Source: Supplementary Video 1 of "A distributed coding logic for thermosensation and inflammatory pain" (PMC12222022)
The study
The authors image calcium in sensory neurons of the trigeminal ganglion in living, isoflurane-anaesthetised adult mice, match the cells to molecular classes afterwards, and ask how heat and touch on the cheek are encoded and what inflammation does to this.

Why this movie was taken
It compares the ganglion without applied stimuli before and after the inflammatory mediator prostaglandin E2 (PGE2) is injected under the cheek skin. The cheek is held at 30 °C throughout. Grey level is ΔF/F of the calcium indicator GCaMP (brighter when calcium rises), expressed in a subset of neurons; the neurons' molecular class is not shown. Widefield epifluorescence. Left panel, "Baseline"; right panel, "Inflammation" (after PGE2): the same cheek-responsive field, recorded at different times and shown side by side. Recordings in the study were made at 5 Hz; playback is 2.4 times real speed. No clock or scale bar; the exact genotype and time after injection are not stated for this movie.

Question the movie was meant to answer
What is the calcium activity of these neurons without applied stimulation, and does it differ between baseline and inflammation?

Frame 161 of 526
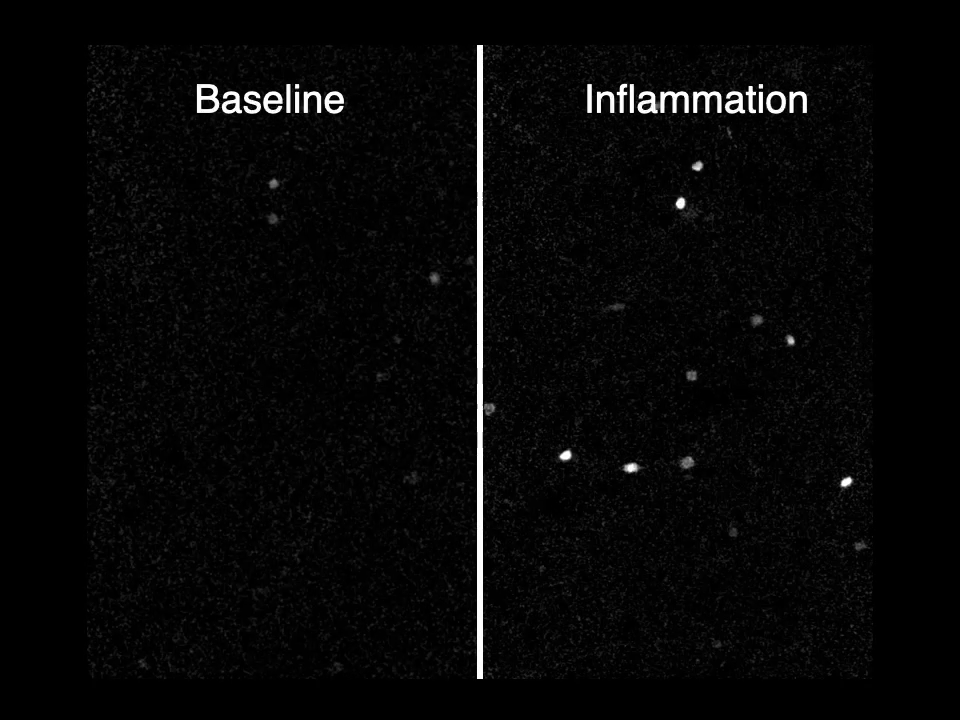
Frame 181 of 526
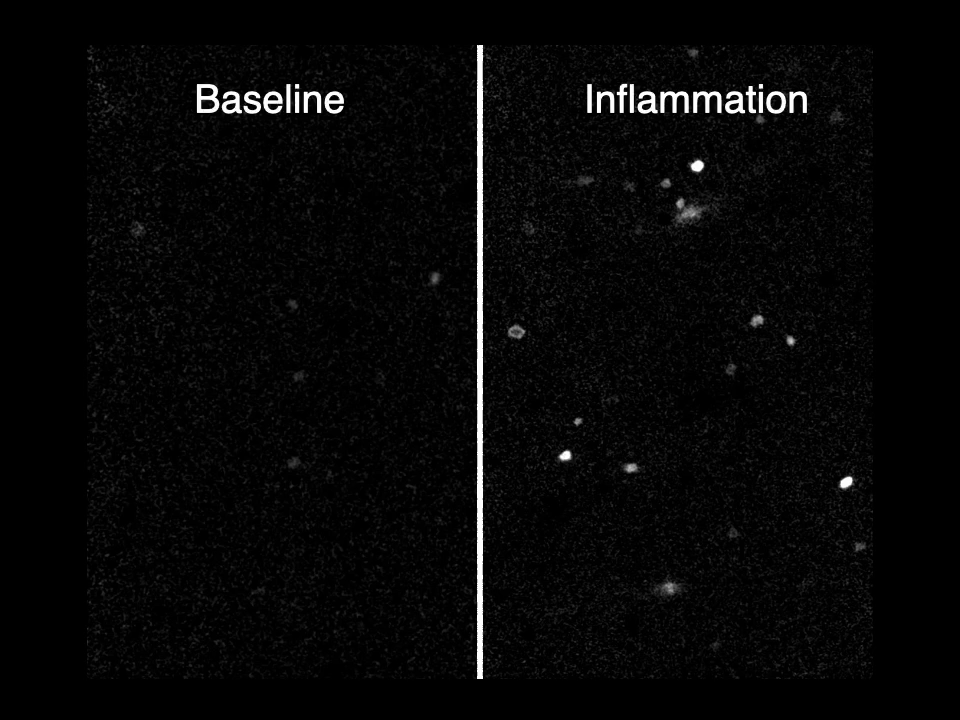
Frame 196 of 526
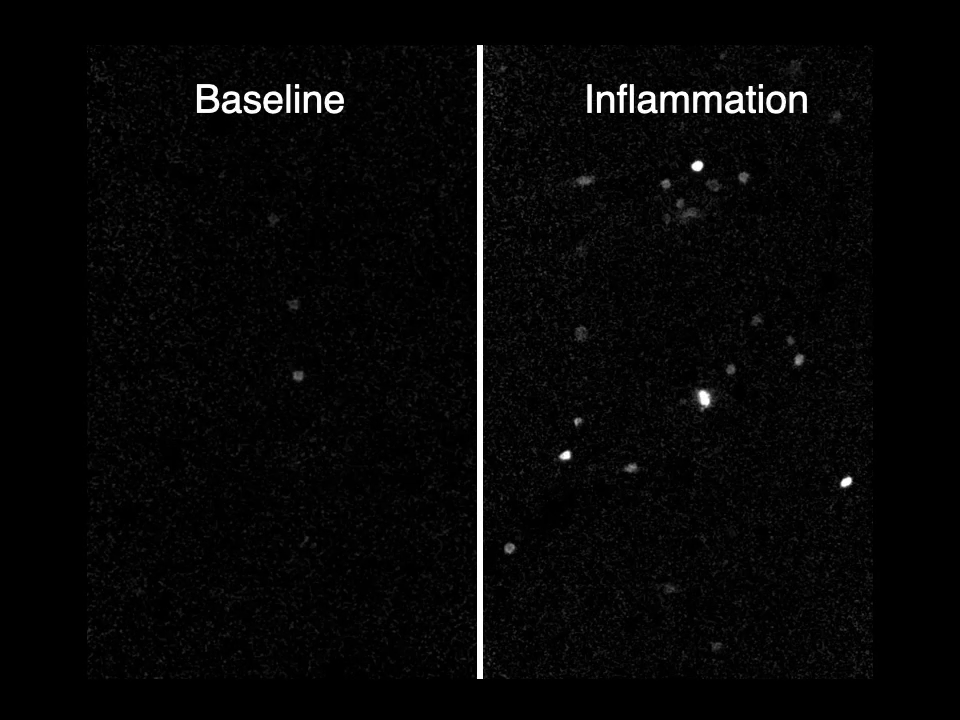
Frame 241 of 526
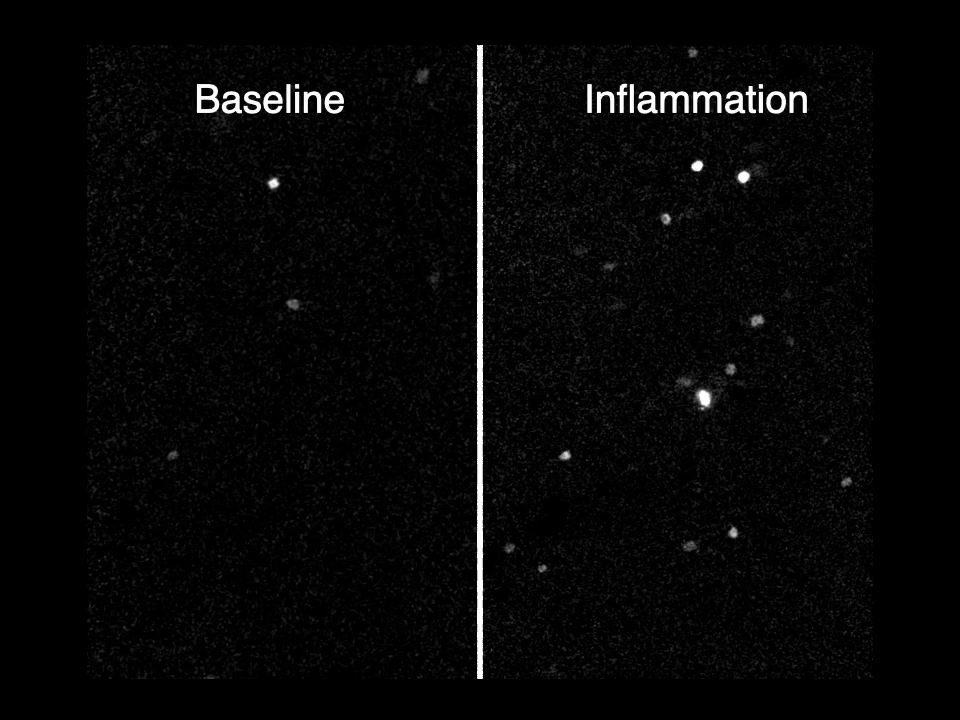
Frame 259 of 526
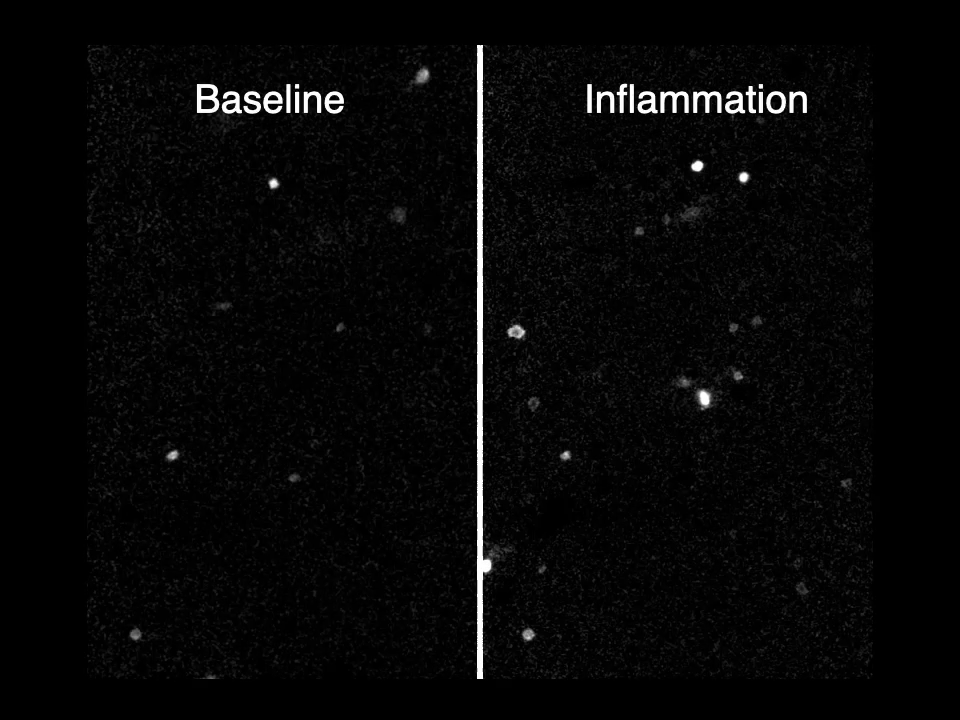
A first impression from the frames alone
A neuron with no visible baseline signal fires as a near-uninterrupted plateau for about 17 s after PGE2. Seen: it lights near frame 161 and stays intense to the end while neighbours burst and clear around it; its matching baseline position never lights. Most cells clear calcium in about a second, so the plateau implies repeated spikes or sustained calcium entry. Inference: a sensitised ending whose threshold has fallen to the holding temperature, turning a silent thermal nociceptor into a tonic one. Alternatives: a spontaneous long bout, impaired calcium clearance in an unhealthy soma, or ectopic firing in the ganglion. Saturation hides pauses.

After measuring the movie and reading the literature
Quiet sensory neuron fires steadily after inflammation
After an inflammatory chemical is injected under the cheek, one nerve cell with no detectable activity in the 30 seconds filmed beforehand switches on and stays bright for at least 17 seconds, probably by firing in repeated bursts, a pattern the paper already plots.

The decisive tests of cause cannot be run on this movie: the skin was never cooled, no nerve or receptor was blocked, no spikes were recorded and no cell labels are shown. What follows separates what is seen from what is inferred.

Seen: one small neuron, of 91 bright sites in the inflamed panel, is dark for nearly 13 s, then lights and stays lit for 17 s until the footage ends. The file then replays its opening, so the end of the bout was not filmed. The matching baseline position, registered and checked with a landmark, is no brighter than random empty sites. This shows no detectable signal in 30 s, not a truly silent neuron.

The smooth plateau is partly made by the display, which clips most of the cell's centre. Its unclipped edge ripples, with 11 peaks; the signal drops below half in 4 of 10 gaps. Both halves ripple together and other cells do not. Elsewhere, transients halve in a median 0.6 s and at most 3.0 s (296 of 307 peaks). Repeated firing with summed calcium is therefore the best reading, but stretches of steady calcium entry or somewhat slow clearance remain possible; one baseline cell stays bright for 8 s without ripple.

Long bouts are not peculiar to inflammation. Runs of 10 s or more occur in 6 of 91 inflamed and 1 of 39 baseline cells, and at 5 s the proportions are similar. The baseline cell with an 11 s run is also the cell with the longest inflamed run, and only 3 of the 6 inflamed long-run cells have an empty baseline site. With one animal and 30 s per condition, this movie alone cannot assign the bout to PGE2.

The paper already reports the pattern. Fig. 3b shows an NP3 neuron going from near silence to a rippled plateau; Fig. 4c, Extended Data Fig. 7 and Extended Data Fig. 8d show sustained unstimulated activity after PGE2, strongest in NP3 or Sst-Cre cells. Calling this cell NP3 is inference.

The suggested cause, a heat threshold lowered to 30 °C, has a basis in cultured cells, where PGE2 lowers TRPV1's threshold to 30.6 °C. Against it, unstimulated activity after PGE2 is largely unaltered without TRPV1. A different thermal route is untested.

Conclusion: an accurate observation and an ordinary example of a published result; its proposed thermal cause is untested and, for TRPV1, weakened by the paper's own data.

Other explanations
1. Heat threshold lowered to the 30 °C holding temperature through TRPV1 (the reader's cause): about 10%, untested in this cell. FOR: PGE2 lowered TRPV1 threshold from 40.7 to 30.6 °C in HEK cells with EP1. AGAINST: PGE2-induced unstimulated activity is largely unaltered in Trpv1-/- mice (Fig. 3f, Extended Data Fig. 6e,f). Non-TRPV1 thermal drive is not excluded.
2. Slow calcium clearance or unhealthy soma: about 12% as main cause. FOR: edge signal takes 1-2 s to halve in its longest gaps, slower than the 0.6 s median; unrippled baseline cell (128,514). AGAINST: 11 renewed rises. Clipping prevents a decay fit.
3. Spontaneous bout unrelated to PGE2: about 20-25% for this cell (may coexist with repeated firing). FOR: baseline cell (173,455) is bright 11 s and the same position (565,455) has the longest inflamed run, 18 s, so that one is not newly recruited; only 3 of 6 inflamed long-run cells, target included, have an empty baseline site. AGAINST: paper's population increase over 105 s windows.
4. Ectopic firing in the ganglion: cannot tell; the site of spike initiation is not visible. Against as the general cause: PGE2 was put in the cheek.
5. Movement, neighbour bleed or flicker: under 3%. The adjacent cell is near dark during the plateau and the far half shows the same ripple.

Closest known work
Nearest: the source paper PMC12222022 (opened), same phenomenon traced by class; left over are only this cell's identity and a plateau duration. PMC5106201 (opened, passages): DRG GCaMP before and 10 min after PGE2, 36 of 75 neurons newly responsive; same recruitment of quiet cells, but not unstimulated plateaus in the passages read. PMC1074353 (opened, passages): PGE2 lowers TRPV1 heat threshold to 30.6 °C in HEK cells; the reader's mechanism, in vitro. PMC5117853 (opened, passages): inflammatory soup including PGE2 changes mechanical sensitivity; no unstimulated plateau in the passages read. PMC2173885 (abstract only): sensitised nociceptors have lower thresholds and increased spontaneous activity.

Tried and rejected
Darkness after frame 376 as the cell switching off: it is the loop. Ripple as neighbour bleed, movement or flicker: rejected. Early ring and area blips at 1-7 s belong to the neighbour at (687,162). First census counted label text, discarded. First decay sample was biased to fast events, replaced. My earlier statement that troughs fall by half or more was too strong: 4 of 10 gaps do. Long bouts as unique to inflammation: rejected, 4-5 of 39 baseline cells reach 5 s. The 15 s census difference depends on threshold and is not relied on. First loop test ran out of memory.

